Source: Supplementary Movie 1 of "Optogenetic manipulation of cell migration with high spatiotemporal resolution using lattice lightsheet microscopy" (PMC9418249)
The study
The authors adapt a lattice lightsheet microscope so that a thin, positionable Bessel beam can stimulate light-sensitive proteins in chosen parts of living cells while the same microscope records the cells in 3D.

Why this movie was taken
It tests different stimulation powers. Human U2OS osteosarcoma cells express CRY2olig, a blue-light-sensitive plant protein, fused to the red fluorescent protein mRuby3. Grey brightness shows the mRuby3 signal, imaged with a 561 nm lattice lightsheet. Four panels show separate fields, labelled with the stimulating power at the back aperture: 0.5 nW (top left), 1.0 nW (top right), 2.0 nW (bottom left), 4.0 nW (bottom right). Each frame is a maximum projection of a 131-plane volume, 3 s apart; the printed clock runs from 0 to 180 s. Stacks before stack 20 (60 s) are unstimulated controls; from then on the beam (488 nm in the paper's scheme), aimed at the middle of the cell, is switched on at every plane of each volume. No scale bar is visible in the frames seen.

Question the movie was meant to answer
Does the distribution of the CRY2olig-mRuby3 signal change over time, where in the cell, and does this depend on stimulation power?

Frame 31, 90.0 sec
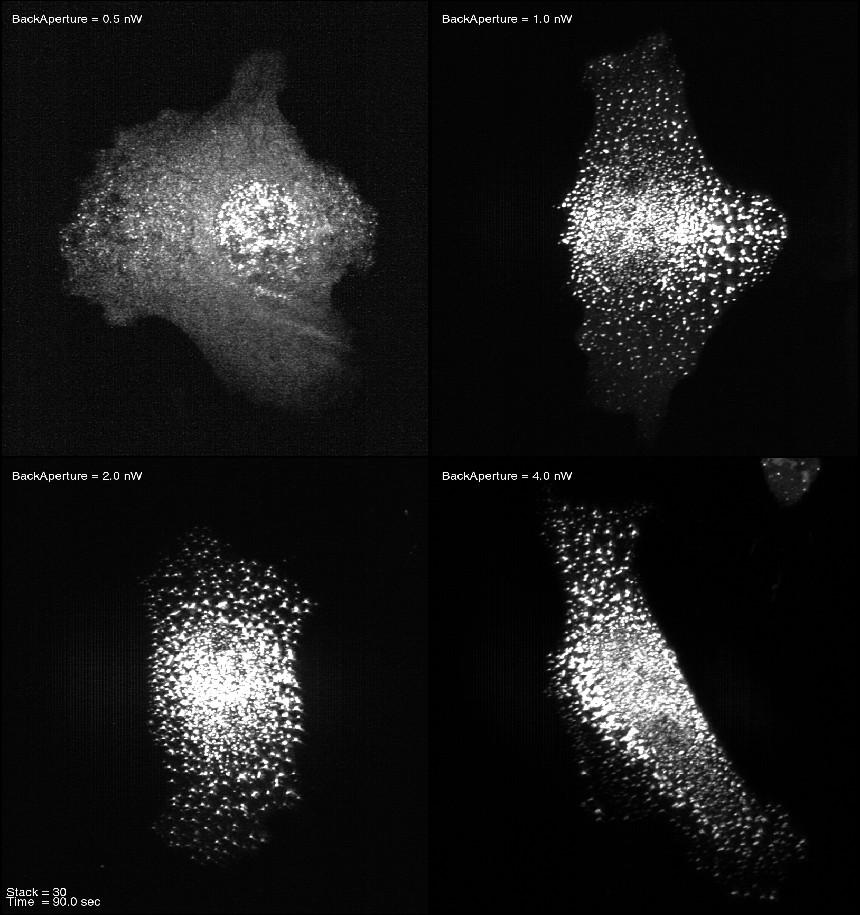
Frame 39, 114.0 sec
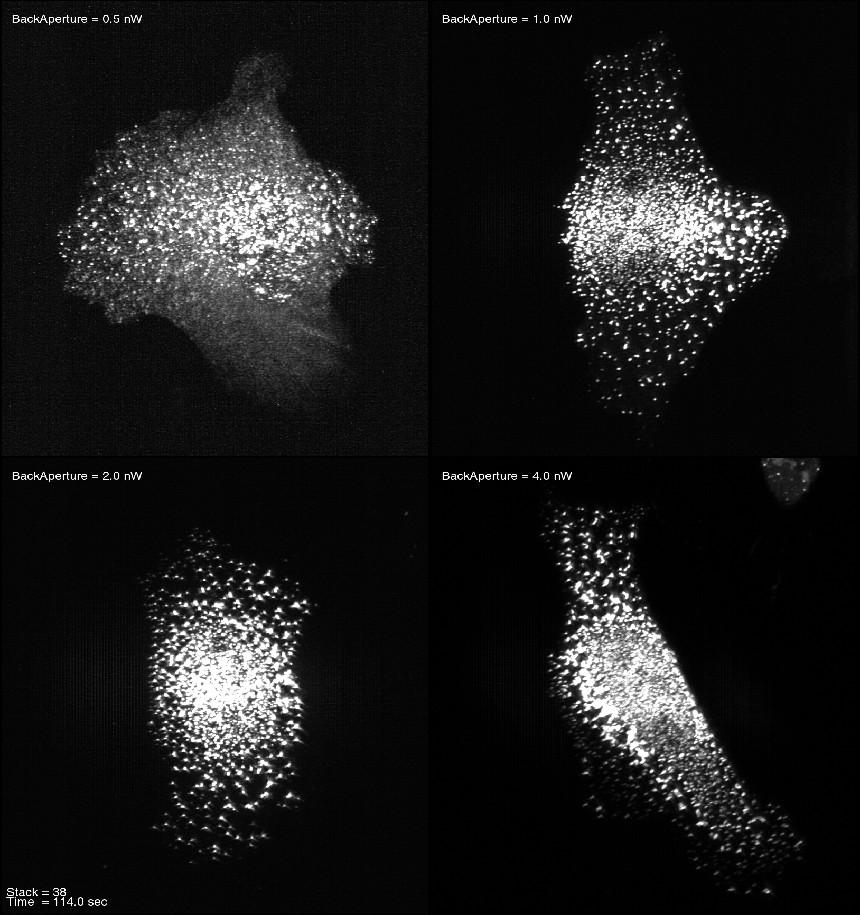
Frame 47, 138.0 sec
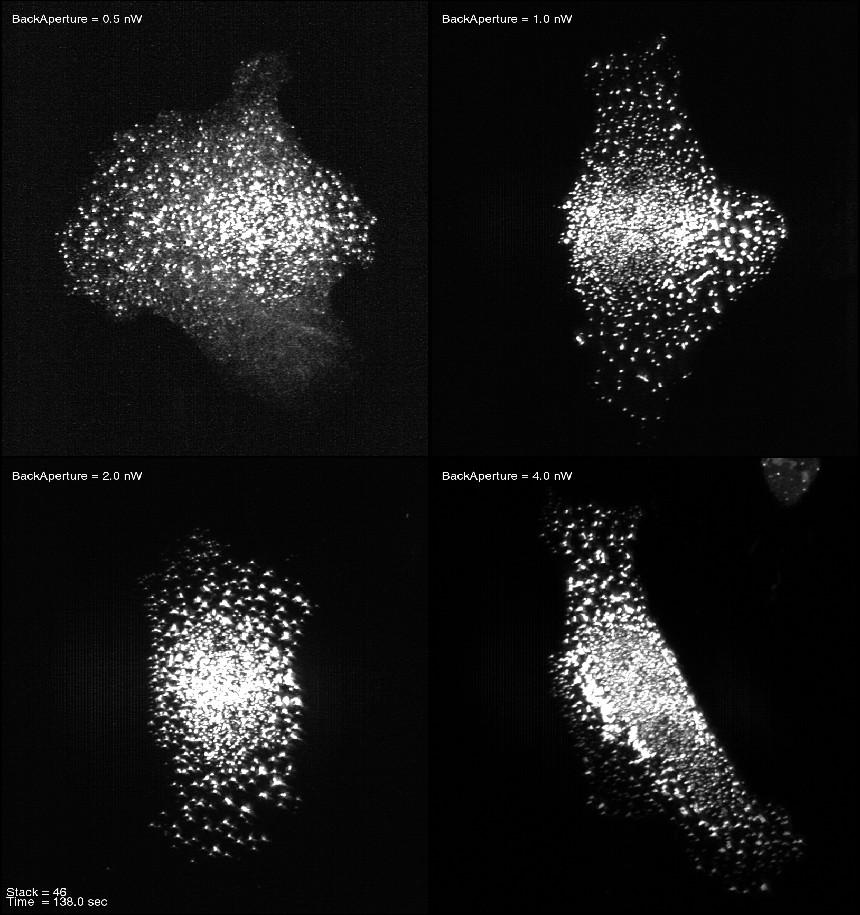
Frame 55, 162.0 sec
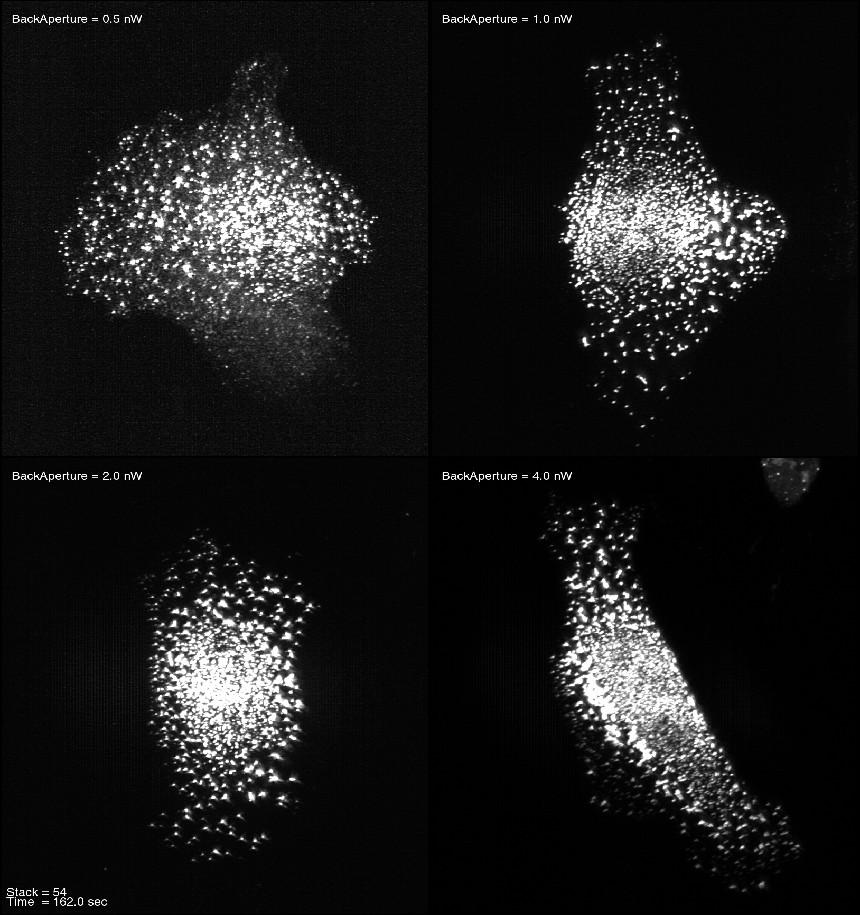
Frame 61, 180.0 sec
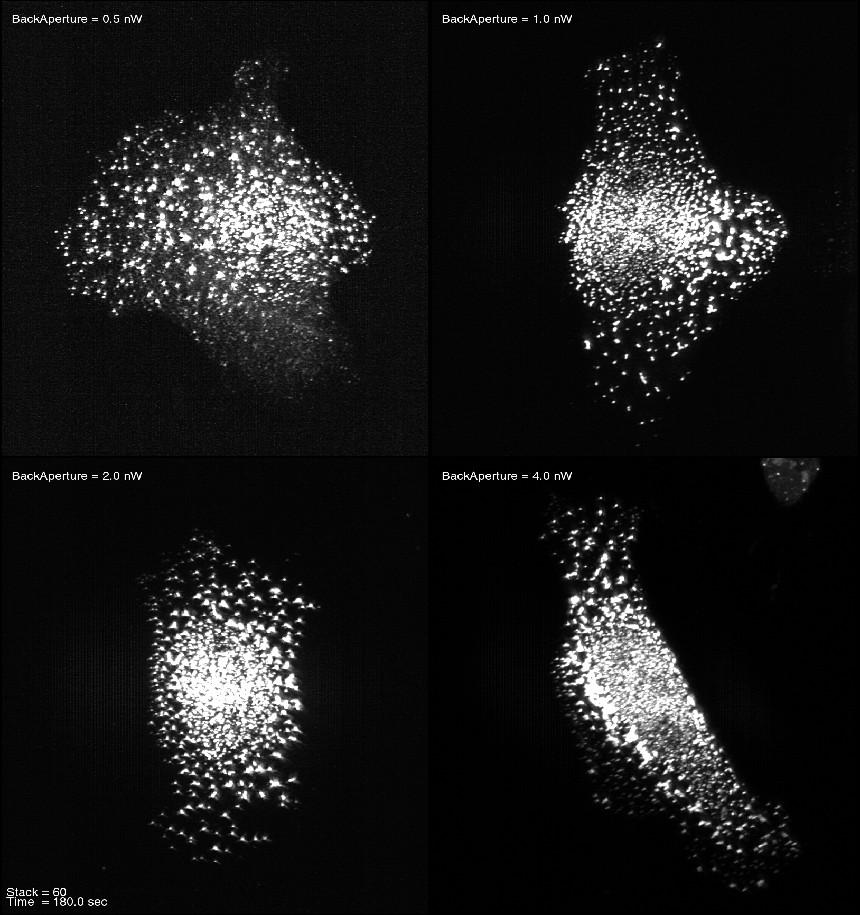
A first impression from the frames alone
Clustering spreads unevenly from the beam and stalls at the base of one lobe. Seen: clusters extend into cytoplasm toward the narrow end by about 114-138 s, while the opposite lobe stays smooth almost up to the nuclear edge until about 150 s, though it was at least as bright before stimulation. The lobe dims throughout. Inference: the nucleus and its clusters may lie between beam and lobe and capture activated protein, or the streaks and crowded cytoplasm may slow transport, while free protein still drains out. A uniform low dose of stray light would not readily give this asymmetry, but an uneven beam profile could.

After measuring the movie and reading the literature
Light-triggered clustering lags in one cell lobe
In one weakly lit cell, protein clusters spread evenly from the light stripe at first but reached one lobe tens of seconds later than other parts at the same distance, while loose protein still drained from that lobe; why is not known.

What is untested comes first. The cause of the lag is unknown: there is no beam map, tracer or second cell at 0.5 nW, and the model I could run argued against flat geometry with draining alone. The observation rests on one cell.

The stimulating fan is a horizontal stripe across each panel, so spread should be judged by vertical distance from it. Measured that way, the 0.5 nW cell is symmetric close to the stripe. At 95 px, about 20 um, a difference appears. The two halves of the lobe cluster at 114-141 s and 135 s or later, against 102-114 s above the nucleus and 81-123 s in low-left cytoplasm on the lobe's own side. This order holds in 7 of 7 spot definitions and 4 of 4 runs with the axis moved. At 60 px there is no consistent lag. The lobe front slows at 69-84 px and then advances, so it is delayed, not stopped. The first reader overstated it: clusters reach the lobe's nuclear edge by 75 s and its base by 105 s. The comparison with the upper neck is weaker by the variance measure.

An offset beam is unlikely as the main cause, because the same-side region is on time. Low expression is excluded at 95 px, where the lobe is at least as bright as either comparison, apart from a one-count difference for its right half.

The lobe's dimming is not special: flanks dim in 4 of 4 panels, and lobe and neck lose signal at about the same rate. That fits clusters capturing free protein and argues against a block on free protein. Larger activated oligomers could still be slowed.

The nuclear-shield idea has mixed evidence. The nucleus clusters first at 0.5 nW, clusters are almost confined to it at 514 nm, and CRY2olig is known to accumulate at nuclear sites. Yet a lag behind the nucleus has an interval clear of zero in only 1 of 6 cells, and is absent on the upper side here. Uneven side light is a serious rival: the authors say side lobes contribute to the broadened response, and Movie 11 shows the profile of only one other cell.

Elsewhere, a weaker lower-side lag appears in 1 of 2 new cells in Movie 2. A small lower-side term is positive in 6 of 6 cells, suggesting minor axis or optical bias.

The source reports the spread and distance-dependent delay and plots the pre-cluster dip, but its 0.5 nW stills end at 18 s. I found no mention of the lobe in what I read. This is an irregular single-cell case of a known process.

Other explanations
1. Axis offset. Against: lag persists with the axis moved +/-4 px, and same-side low-left cytoplasm is on time. For a small part: a lower-side term is positive in 6 of 6 cells, interval above zero in 5 of 6 (including 4 nW, 3.6 stacks, wide), using hand-set axes, so a minor optical or axis bias probably exists. Main cause 0.1.
2. Uneven stray light with depth. For: the authors say side-lobe energy as well as diffusion broadens the response; Fig S3 shows light fanning out beyond the focus. Against: in Movie 11 (1 other cell) the stripe profile is near symmetric to 80 px; farther out the lower side is slightly higher, the wrong direction, but that plateau includes bleed-through. No map for this cell. 0.25.
3. Nucleus as shield or sink. For: at 0.5 nW the nucleus clusters first and at 514 nm clusters are almost confined to it; lower side 90-120 px behind nucleus t=53 (n=5) vs beside 39 (n=2). Against: no lag behind it above (32 vs 33.5); interval clear of zero in 1 of 6 cells (1 nW, +2.2 stacks), including zero in 5 of 6. Nuclei boxed by eye. Sole cause 0.1, contributor 0.3.
4. Streaks or crowding. For: streaks cross the lobe base. Against: free protein leaves unhindered. Slowing of larger oligomers untested; 1 cell. 0.1.
5. Detection bias. Against: 7 of 7 definitions agree at 95 px. Thick cytoplasm in projection may still hide small spots. 0.05.
Causes can combine.

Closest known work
- PMC9418249 (source, opened): nearest. Same spread, delay with distance, and pre-cluster dip. Left as new: unequal arrival at equal distance in one cell at 0.5 nW.
- PMC9308134 (opened, passages): models of locally lit BcLOV4 recruitment in which cell shape and protein level shape the response. Differs: membrane recruitment, no clustering front.
- PMC5482817 (opened, passages): CRY2olig accumulates at nuclear sites resembling speckles immediately after light. Differs: 1 s blue-light exposure, no travelling front.
- PMC5601944 (CRY2 interactions): not opened, lead only.
Seven searches, titles and abstracts only, gave no closer match.

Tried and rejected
- Axis offset as main cause: fails the same-side control and axis shifts.
- Dim expression: rejected at 95 px, not for the tip.
- Detection threshold: 7 of 7 definitions agree at 95 px.
- Nuclear shadow as a general effect: 1 of 6 cells.
- Flat geometry plus draining: model does not give the lag.
- Bleaching: unstimulated stacks nearly flat after the first, late bleaching not excluded.

